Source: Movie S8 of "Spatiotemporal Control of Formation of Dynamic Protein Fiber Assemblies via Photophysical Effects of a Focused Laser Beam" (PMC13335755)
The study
The authors focus a continuous near-infrared laser (1064 nm) at the air/solution interface of droplets of purified protein in water-based buffer, and test how tubulin (porcine brain) responds, with or without the motor protein kinesin and its fuel, ATP. There are no cells.

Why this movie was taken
It is the condition with kinesin but no ATP, to be compared with a matching movie with ATP. The solution (about 20 µM unlabelled tubulin, 8.4 nM GFP-fused kinesin, GTP) is sandwiched between two coverslips about 100 µm apart, and the laser (about 0.8 W) is focused on the side surface of the solution. Single panel, greyscale confocal fluorescence: the signal is GFP-kinesin; tubulin itself is not labelled. In the related figure the laser is on from t = 0 to t = 100 s and imaging continues to about 1400 s; the movie's own frame interval and scale are not given, and no clock or scale bar is visible in the frames checked. The no-ATP condition is taken from the movie number, not from a label.

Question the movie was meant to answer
How does the distribution of GFP-kinesin near the interface change, if at all, during and after laser irradiation when ATP is absent?

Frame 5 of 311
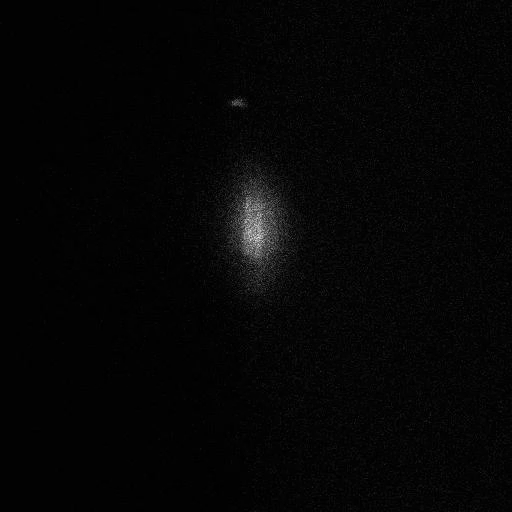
GFP-kinesin, at only 8.4 nM, is here mixed with a more than 2000-fold excess of unlabelled tubulin dimers. GTP-bound tubulin can assemble into microtubules when it is concentrated and warm enough, and kinesin normally walks along them, spending one ATP per 8 nm step. Without ATP, kinesin with an empty nucleotide pocket is known from other work to grip microtubules in a tight, non-walking rigor state; GTP is generally a poorer fuel. The motor should therefore act mainly as a binding marker, testing whether the laser can gather protein at the air/solution edge by optical force, heating or flow, and whether the gathered material lasts once the laser stops.

GFP-kinesin starts to collect while we watch: the edge is bare in the first two frames, a haze appears there at frame 3, and by frame 5 it is about half as long again and brighter, elongated along the presumed interface. The laser therefore probably came on around frame 2 or 3, although nothing marks it. The patch has graded edges and no resolved filaments, so it probably reflects a loose concentrate of kinesin with tubulin; out-of-focus light could add to the haze. A small separate spot farther along the edge was already there before the haze, so it is probably a pre-existing aggregate. Microtubules cannot be confirmed, since tubulin is unlabelled.

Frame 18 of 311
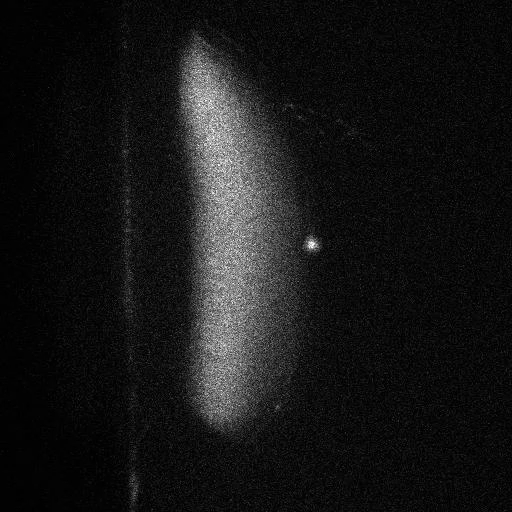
GFP-kinesin keeps accumulating at the laser-treated edge, apparently without ATP-driven walking: up to frame 13 the haze steadily doubles in length and brightens. The jump to a much larger body is a different matter. Between frames 13 and 14 the body becomes about 75% longer while its peak brightness falls by half and the surrounding solution becomes about twice as bright. Opposite changes in one frame fit a move to a new optical section, deeper in the solution, better than growth, so the full size had been hidden. From there it lengthens by about another sixth and sharpens, which may mix growth with further refocusing. A brief tilt around frame 9 was gone a frame later and was shared by the faint haze beyond the edge, so the view probably moved during the scan.

Known from other work, laser heating of water drives convection and favours tubulin assembly. Probably flow and optical force deliver tubulin, while kinesin binds whatever forms. The even interior with no resolved filaments fits a dense protein phase or a packed microtubule mesh equally well.

A thin line of GFP-kinesin, probably adsorbed protein at the air/solution surface, now runs beside the body across a dark gap. The body therefore appears to lie inside the solution, steep-edged toward the line and graded toward the bulk, although a tilted meniscus could create the gap. The bright spot on its solution side is probably an aggregate.

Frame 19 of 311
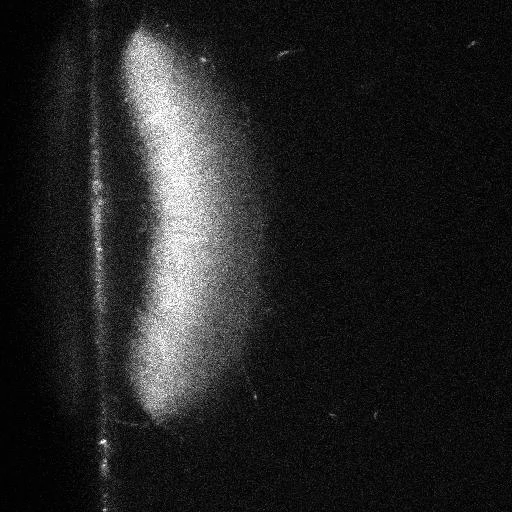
The kinesin-rich body keeps its cohesion while its face toward the surface line becomes clearly concave: both ends now lie closer to the line, while the middle gap is nearly unchanged. This relative change is real within the imaged plane, but line and body also shift and brighten together in one frame. A moved meniscus or a changed focal plane could therefore explain much of the step, and brightness alone does not show new kinesin binding.

The crescent could reflect protein packed around a heated or flow-swept zone near the laser focus, though the focus itself is not visible. The faint haze beyond the line, matching the body's length, is probably its reflection at the air/solution surface.

Short streaks now lie in the solution, and a thin strand runs from the body's lower tip toward the line. They may be kinesin-decorated microtubules or bundles, or aggregates blurred by flow. The former bright spot is gone, so it was carried away or left the focal plane.

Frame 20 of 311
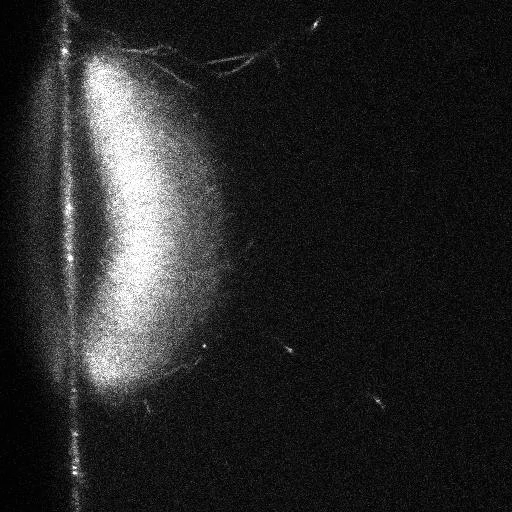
The kinesin-rich body now looks closer to the air/solution surface and about 12% shorter along it, with a narrower gap to the surface line, especially at the ends. Real compaction is possible, but a new optical section through a body that narrows with depth is at least as likely. Line, core and surrounding solution all brighten together, line and body shift together, and fine structures that were absent a frame ago are suddenly sharp. The haze beyond the line shortened and brightened with the body, supporting the reflection reading.

GFP-kinesin now marks long, thin, curved and forked filaments at the body's upper end, with a fainter strand along its lower end. This favours kinesin-decorated microtubules or bundles over flow-blurred aggregates, at least outside the body. The forks could be bundles splaying or filaments crossing. Because they appear within one frame, they were probably brought into focus, or possibly swept in by laser-driven flow, rather than grown in place. Rigor-like kinesin binding would explain their labelling without ATP. The body's interior remains unresolved.

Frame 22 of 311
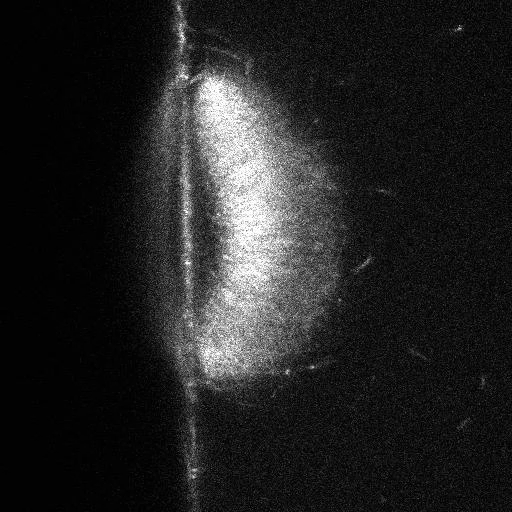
The kinesin-rich body probably has not contracted again. In one frame it looks about 9% shorter along the interface and its gap to the surface line narrows, while its depth into the solution is unchanged. In that same frame the long forked filaments give way to a curved loop at the upper tip and a short bridge to the surface line, and a beaded strand replaces the fainter one at the lower end. So complete a swap at both ends is what a new optical section through a three-dimensional body would show, although fast loss or regrouping of filaments is not excluded. The sideways jump that follows carries body, line and nearby filaments together; that is probably repositioning of the view, and it says nothing about motor activity.

After the swap, the loop, bridge, lower strand and a streak beside the bulk-facing side keep their places, while those farther out change position. Filaments near the body are therefore probably tethered or in slow flow, whereas distant ones drift.

The bridge has a mirror copy beyond the line, strengthening the reflection reading. Fine streaks now crossing the slightly dimmer core hint at a packed microtubule mesh, perhaps revealed by refocusing or less saturation.

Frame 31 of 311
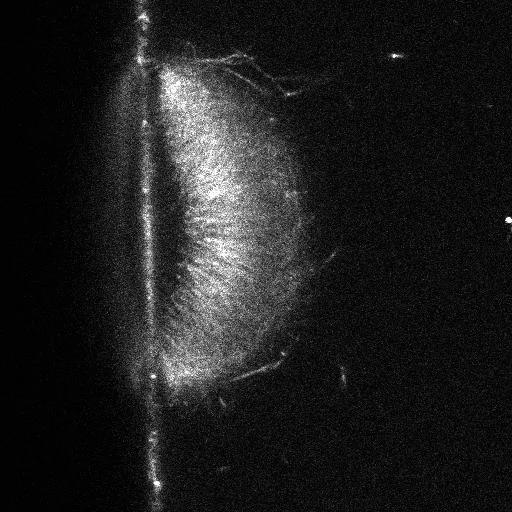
The kinesin-rich body is resolving into a fan of fine striae that run roughly perpendicular to its concave face. Aligned, kinesin-decorated microtubule bundles are the likeliest reading, and they fit better than a random mesh or a structureless protein phase. Their alignment apparently needs no kinesin walking. Further assembly, crowding or strain in a relaxing gel could produce it, while slow dimming of the saturated core makes existing bundles easier to see.

The body did not really shorten and regrow on the way. At frame 23 the view shows yet another section, with a bright edge spot and a curved strand below the lower tip. Then at frame 25 the forked upper filaments and the lower strand of frame 20 come back in the same places, and the body regains the same length. The apparent contraction was therefore a change of optical section, and the outer filaments had kept their positions. Against frame 20, the same section now shows clearer striae, even in its unsaturated bulk-facing part, so their sharpening is not focus alone.

From frame 25 the outline and filaments hold and nearby free streaks only creep, so laser-driven flow has probably weakened. If the frames evenly span about 1400 s and the laser came on as the haze appeared, 100 s of irradiation would end near frame 24 or 25, but nothing marks that moment. The assembly now holds together as a cohesive, gel-like network.

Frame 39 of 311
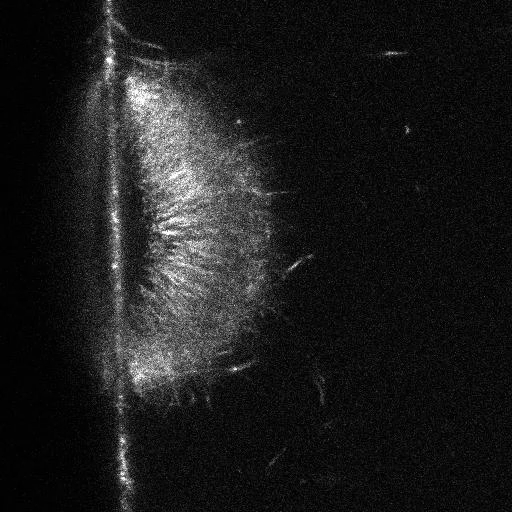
The aligned microtubule bundles inferred in the kinesin-rich body are becoming more distinct. At the middle of its concave face, a few thick, bright bundles now stand apart across dark gaps, spreading toward the bulk as if from a point near the surface line. Their contrast rises steadily through the interval and levels off only near its end. Lateral bundling by crowding or kinesin bridging is plausible. Either way, a fan-like order has formed apparently without motor walking.

Fine filaments also gradually fringe the bulk-facing edge and lower end. They could be microtubules growing outward or loosening from the body. However, the upper forked filaments fade as others appear, including strands seen in the frame 22 section, so slow focal drift toward that section is the likelier cause of the changes at the margin.

Surface line, body and nearby filaments creep together toward the air side while one distant streak stays put. The meniscus is probably moving and carrying the cohesive network along, though that streak may simply drift independently.

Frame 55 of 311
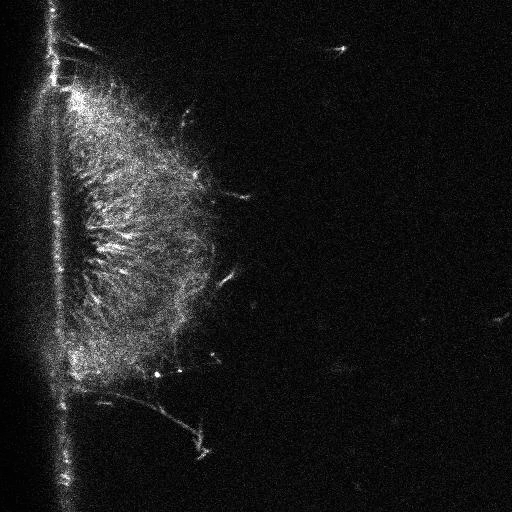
The kinesin-decorated network holds together while coarsening from a fine, regular fan into a more irregular mesh. At the concave face, the bundles now form separate, ragged teeth with dark gaps along much of its length, while strands deeper inside look more curved and entangled, and some run along the bulk-facing rim. The focus is drifting, but around frames 45 to 51 the margin matches the section seen at frame 22, and in that matched section the interior has gone from nearly smooth to clearly bundled. Much of the coarsening is therefore real. Gradual lateral bundling, or elastic relaxation of a crosslinked gel, could do this without motor walking.

The body looks about 5% shorter, mostly late, and its upper tip gains a short bridge to the surface line. Late in the interval, a long curved filament with a branched end appears below the lower tip and then moves with the network, so it is probably tethered. A curved strand lay there in the frame 23 section too, so the filament has drifted into focus rather than grown, and the late shortening is probably part of the same drift. Bright spots on the lower strand may be kinesin-rich crossings or trapped aggregates.

Line and body continue toward the air side. The distant streak at first lags, then catches up, so meniscus movement probably accounts for the early phase, with flow or a view shift later.

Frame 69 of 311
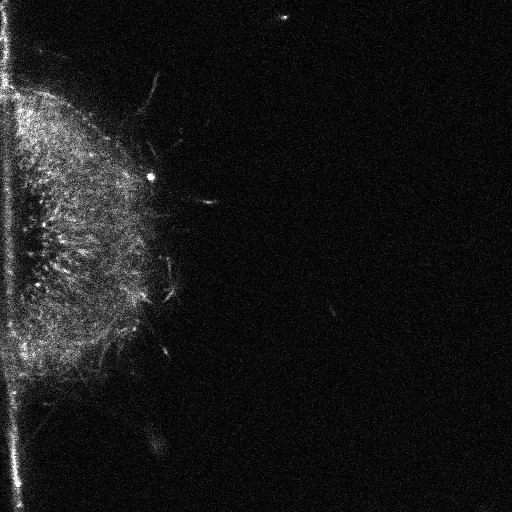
The kinesin-rich network holds together, still anchored along the surface line: an edge spot keeps almost the same distance from the line, and its length along the interface falls only about 6%, as expected of a section moving toward a smaller part of a dome-shaped body. The whole assembly creeps further toward the air side with that line.

Between about frames 57 and 66 the margin, edge spot and lower curved filament match the single section glimpsed at frame 23, so these outer parts have stayed fixed for most of the movie so far. The interior has not: it was a smooth, bright mass there and is now a mesh of separate bundles, which supports real coarsening without motor walking.

At the concave face, long teeth gradually break into shorter strokes and dots, some inside the formerly dark gap. These are probably bundles cut obliquely as they tilt out of the imaged plane, although fragmentation or clumping is possible. Meanwhile the long lower filament fades and its branched end blurs, other filaments sharpen, and finally a thin upper rim appears in one step, all signs of the same slow focal drift.

The bright edge spot, probably a trapped kinesin-rich aggregate, and the upper curved filament persist, as expected if tethered. Loose streaks in the bulk come and go, so they drift freely; nothing here requires motor walking.

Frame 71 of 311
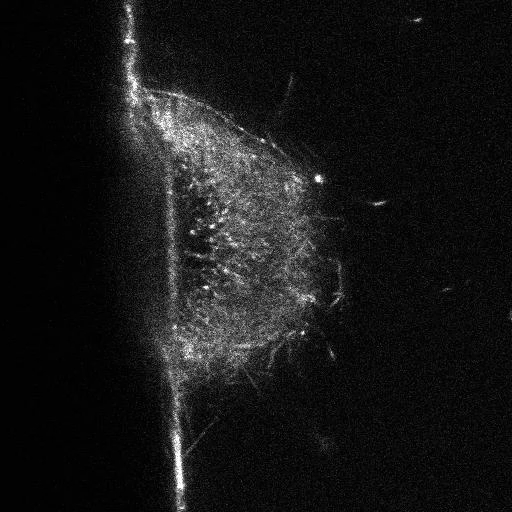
The kinesin-rich network keeps its architecture, and the striking displacement and skew are probably not its own deformation. In the first step, body, surface line and distant streaks jump away from the air side almost together, as expected if the view was repositioned. In the second, displacement depends on height: line, upper filament and free streak near the top move about half as far as everything lower down. The view probably moved again during the scan, so the kinked line and stretched upper shoulder are not evidence of pulling.

A small real change may remain: the line-to-edge-spot distance widens by about 4%, perhaps through meniscus movement or a new section. The upper rim sharpens into a thin, beaded, probably kinesin-decorated bundle reaching the line, and a straight lower filament becomes clear, while more teeth become dots and the lower tuft fades. This extends the focal-drift reading; new growth is unnecessary. A loose streak turns and drifts separately from the cohesive network. Mirrored haze again flanks the line, supporting reflection.

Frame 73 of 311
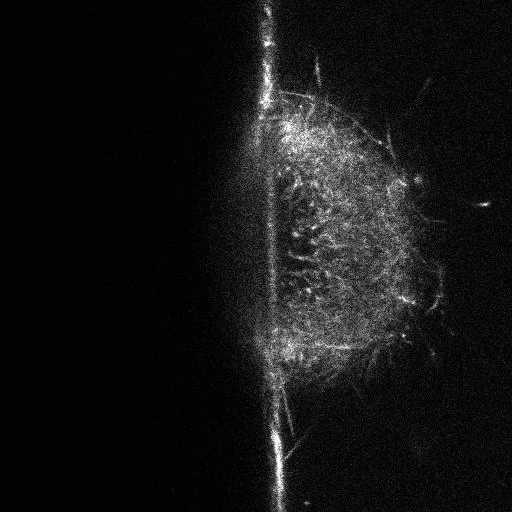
The kinesin-rich network keeps its shape and its hold on the surface line. Its length along the interface and its distance from line to edge spot are essentially unchanged, although everything shifts away from the air side. The earlier kink disappears within one frame as the upper line and upper filament catch up, and the whole assembly then moves almost rigidly. This strongly supports repositioning of the view during a scan, rather than elastic recoil or motor pulling.

The new detail is probably a different slice through the same three-dimensional mesh. The edge spot dims sharply, while the lower rim bundle, a straight filament beside the line and a short bulk-facing bundle sharpen. At the concave face, some dots become curved strokes, which suggests obliquely cut bundles more than fragmentation into clumps; true rearrangement remains possible.

Above the body, a newly visible filament rotates and shifts relative to the network, so it is probably loose or held at one end. Passive flow or thermal motion would suffice.

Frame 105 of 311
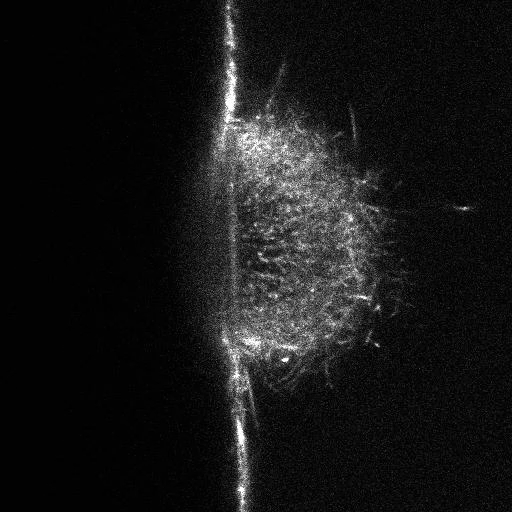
The kinesin-rich network remains a cohesive body on the surface line, with no sign of dispersal or sustained motor-driven contraction. Its depth from the line is almost unchanged. Its appearance changes progressively, fastest around frames 91 to 95: the upper rim bundle fades and disappears, finer strands partly fill the dark gap at the concave face, the bright edge spot drops out of view, and a bright spot appears near the lower end. The assembly also shifts toward the air side then, so a new focal section is likelier than reorganisation; its apparent shortening along the interface, by about 8%, is not secure evidence of shrinkage.

The new section shows fine filaments radiating into the bulk, probably kinesin-decorated microtubules or bundles at the network's margin. Growth is possible but unproven.

The filament above the body gradually swings through roughly 25° and now appears to reach the upper edge, favouring the earlier idea of a one-ended tether pivoting passively. The distant streak moves less than the line, so its distance from the line grows by about 9% as the section changes. Independent drift could do this, but so could the section cutting an oblique filament farther from the network.

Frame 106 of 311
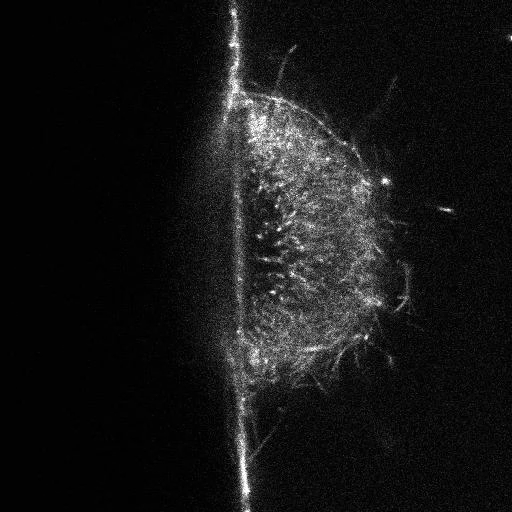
The kinesin-rich network has probably not reorganised. Its upper rim bundle returns in a single frame as a continuous, beaded arc from the surface line around the upper bulk-facing shoulder, the bright edge spot reappears in its old place, and the dark gap at the concave face reopens with its dots and short strokes. Bundles are unlikely to dissolve and rebuild in the same place this quickly, so this reversal strongly supports the earlier focal-section reading and shows that the apparently lowered upper edge was not shrinkage. The rim and the finer strands that had filled the gap therefore probably lie at different depths of one cohesive, three-dimensional mesh.

The new section also shows a curved, branched filament beside the bulk-facing edge and splayed filaments at the lower margin, probably kinesin-decorated microtubules or bundles brought into focus rather than newly grown. The filament above the body still reaches the rim, consistent with a tether. The distant streak also snaps back, within the same frame, to the distance from the line it had at frame 73. Chance drift would hardly do that. It is probably one optical cut through a long, oblique filament that is held in place, perhaps rooted in the network. Nothing here requires motor walking.

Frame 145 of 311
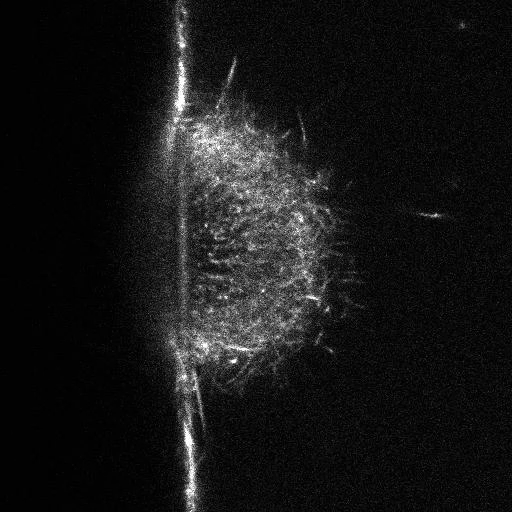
The kinesin-rich network stays cohesive and attached to the surface line, with no dispersal or contraction that would suggest motor walking. Its depth from the line is almost unchanged, and the main strokes at the concave face persist as fine strands fill the spaces between them. The upper rim bundle fades piece by piece, leaving a lower, bristly upper edge. Because these changes recreate the appearance of frame 105, slow drift into that deeper or shallower section of the mesh is likelier than disassembly, though local loss of microtubules remains possible.

Fine filaments now fringe the upper and bulk-facing edges, probably kinesin-decorated microtubule ends or bundles; growth cannot be separated from focus. The filament above the body keeps its place and seems to cross the fading rim, so it is probably anchored within the mesh rather than on the rim.

Line and network creep steadily toward the air side, while the distant streak moves about a quarter as far. Its distance from the line therefore grows by almost a fifth, repeating the outward shift seen as the section drifted between frames 73 and 105. That repeat favours an oblique, held filament being cut farther out as the focus drifts.

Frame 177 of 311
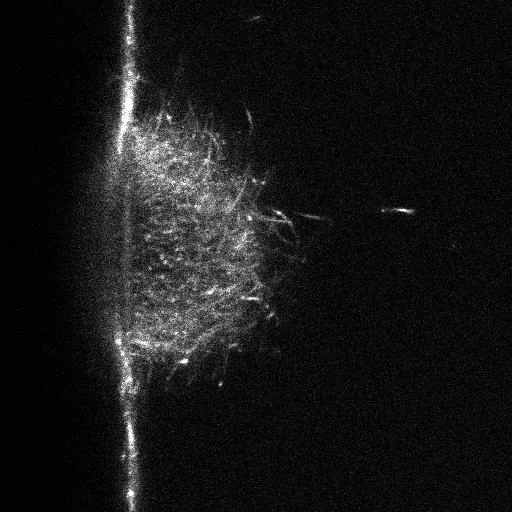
The kinesin-rich network remains attached to the surface line, but its margin is opening from a dense, bristly edge into separate curved and crossing filaments, probably kinesin-decorated microtubule bundles. The upper shoulder looks thinner, and the dense outline pulls in slightly there, while the lower edge and a short bulk-facing bundle keep their places. Because the filament above the body and the straight one beside the lower line fade gradually as the curved filaments sharpen, continued focal drift toward a smaller section of the mesh is the likeliest cause. Slow microtubule loss or loosening at the periphery would look similar. Nothing shows the directed, sustained contraction expected of motor walking.

Short filaments appear briefly in the bulk, as expected of free microtubules or bundles. The distant streak tilts back and forth and moves about 60% as far as the line, mostly in the same steps, so view drift carries both. The rest of its displacement takes it still farther from the network, as expected if the drifting section cuts an oblique filament farther out. A short bundle now visible between it and the bulk-facing edge, nearly in line with it, may be another part of the same filament.

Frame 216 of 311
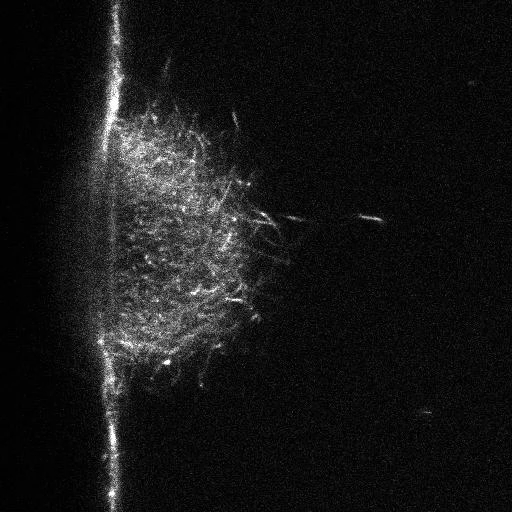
The kinesin-rich network is now nearly static: it stays attached along the surface line, with no measurable change in its depth, its length along the line, or in the main strokes, loops and marginal bundles. Probably the kinesin-decorated microtubules are crosslinked or entangled enough to hold this shape without motor walking. Rigor-like kinesin binding may contribute, but unlabelled tubulin leaves the links unseen.

The slow loss of periphery that I kept open at frame 177 now looks less likely, because the upper margin barely recedes and the faded filament above the body is again faintly visible. A strand bridging the line to the upper edge and a fuller bulk-side loop appear only briefly, as expected of focal fluctuation or thermal swaying.

Line and network shift toward the air side, back, then out again, and the distant streak follows both ways, so the view is probably drifting. The streak's steady outward displacement has stopped now that the section is stable, as the oblique-filament reading predicts. Late on, the streak tilts and comes about 4% closer while the network does not deform, so it can still swing.

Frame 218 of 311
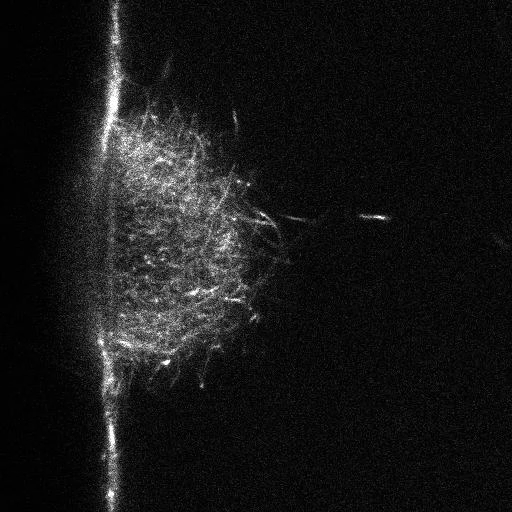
The kinesin-decorated network still behaves as an arrested gel: its outline, main strokes, edge spot and attachment along the surface line stay put, with no inward pull that would suggest motor walking. Only its thin margins change. The upper fringe and the hanging lower filaments sharpen while a loop on the bulk-facing edge fades, and the fine strand from the surface line to the upper edge reappears. Its return suggests a lasting strand that moves in and out of the imaged slice, rather than one that repeatedly forms and dissolves.

The distant streak slides outward and bends, then largely returns and straightens within two frames. Flexing fits a semiflexible microtubule or thin bundle pushed by thermal motion or weak flow. Returning to the same area, roughly in line with the short bulk-facing bundle, again suits a filament held to the network by a stretch that lies out of focus, though no connection is resolved. Fainter streaks farther out vanish, appear or turn between frames, as untethered filaments would.

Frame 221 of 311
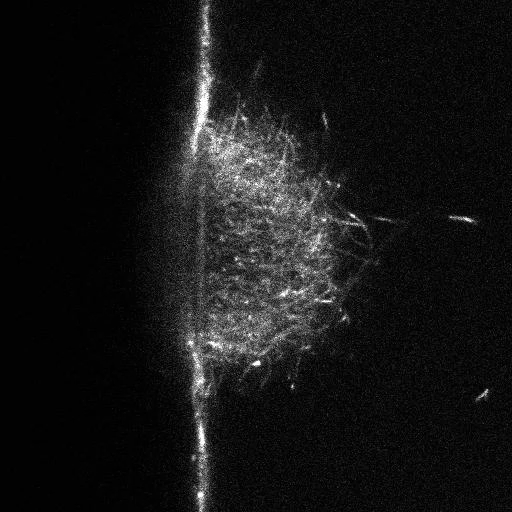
The kinesin-rich network stays an arrested, cohesive gel. Although everything moves away from the air side, this is probably repositioning of the view: surface line, edge spot, hanging filaments and distant streak all shift by the same amount, with no lasting bend at the thin margins. The brief shear midway recalls the earlier one, with the upper part in its old place and the lower part already displaced, and it is gone one frame later. A view moved during a scan explains this; elastic recoil or motor pulling is not needed.

The distant streak keeps its distance from the network and only tilts slightly, consistent with loose tethering. A faint oblique strand, already barely visible before, runs from the bulk-facing edge toward it and could be part of such a tether, though no connection is resolved. By contrast, a short kinesin-labelled filament newly visible in the lower bulk turns and shifts within one frame, so it is probably free and moved by thermal motion or weak flow.

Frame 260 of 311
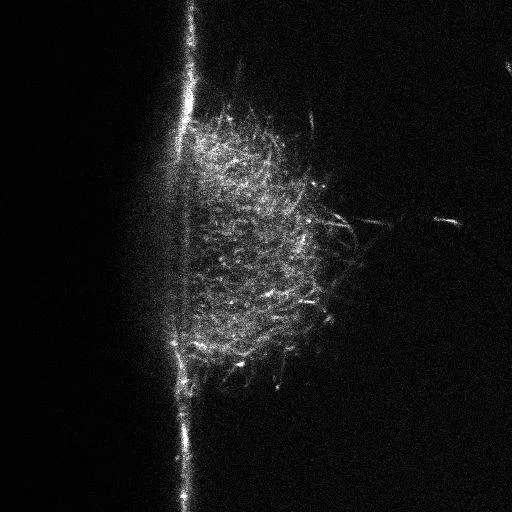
The GFP-kinesin-labelled network stays arrested: its depth from the surface line, fine outline and bulk-facing loop are essentially unchanged, and no signal visibly spreads into the bulk. Everything moves toward the air side by nearly the same distance, overshooting late and partly returning, so view drift is enough to explain it. If frames are evenly spaced, the laser has been off for many minutes. Such persistence argues against reversible laser trapping alone and suggests long-lived microtubules held by entanglement or crosslinks. In other work, strongly bound kinesin stabilises microtubules, which might help here, although kinesin is scarce and could exchange without changing the signal.

The distant streak tilts, shifts slightly and then regains its spacing from the network, strengthening the tether reading. An isolated-looking filament beyond the upper shoulder also keeps its place, probably anchored out of focus. By contrast, short filaments in the bulk appear and vanish, as freely drifting ones would. Small strands sharpening along the lower rim could be focal changes.

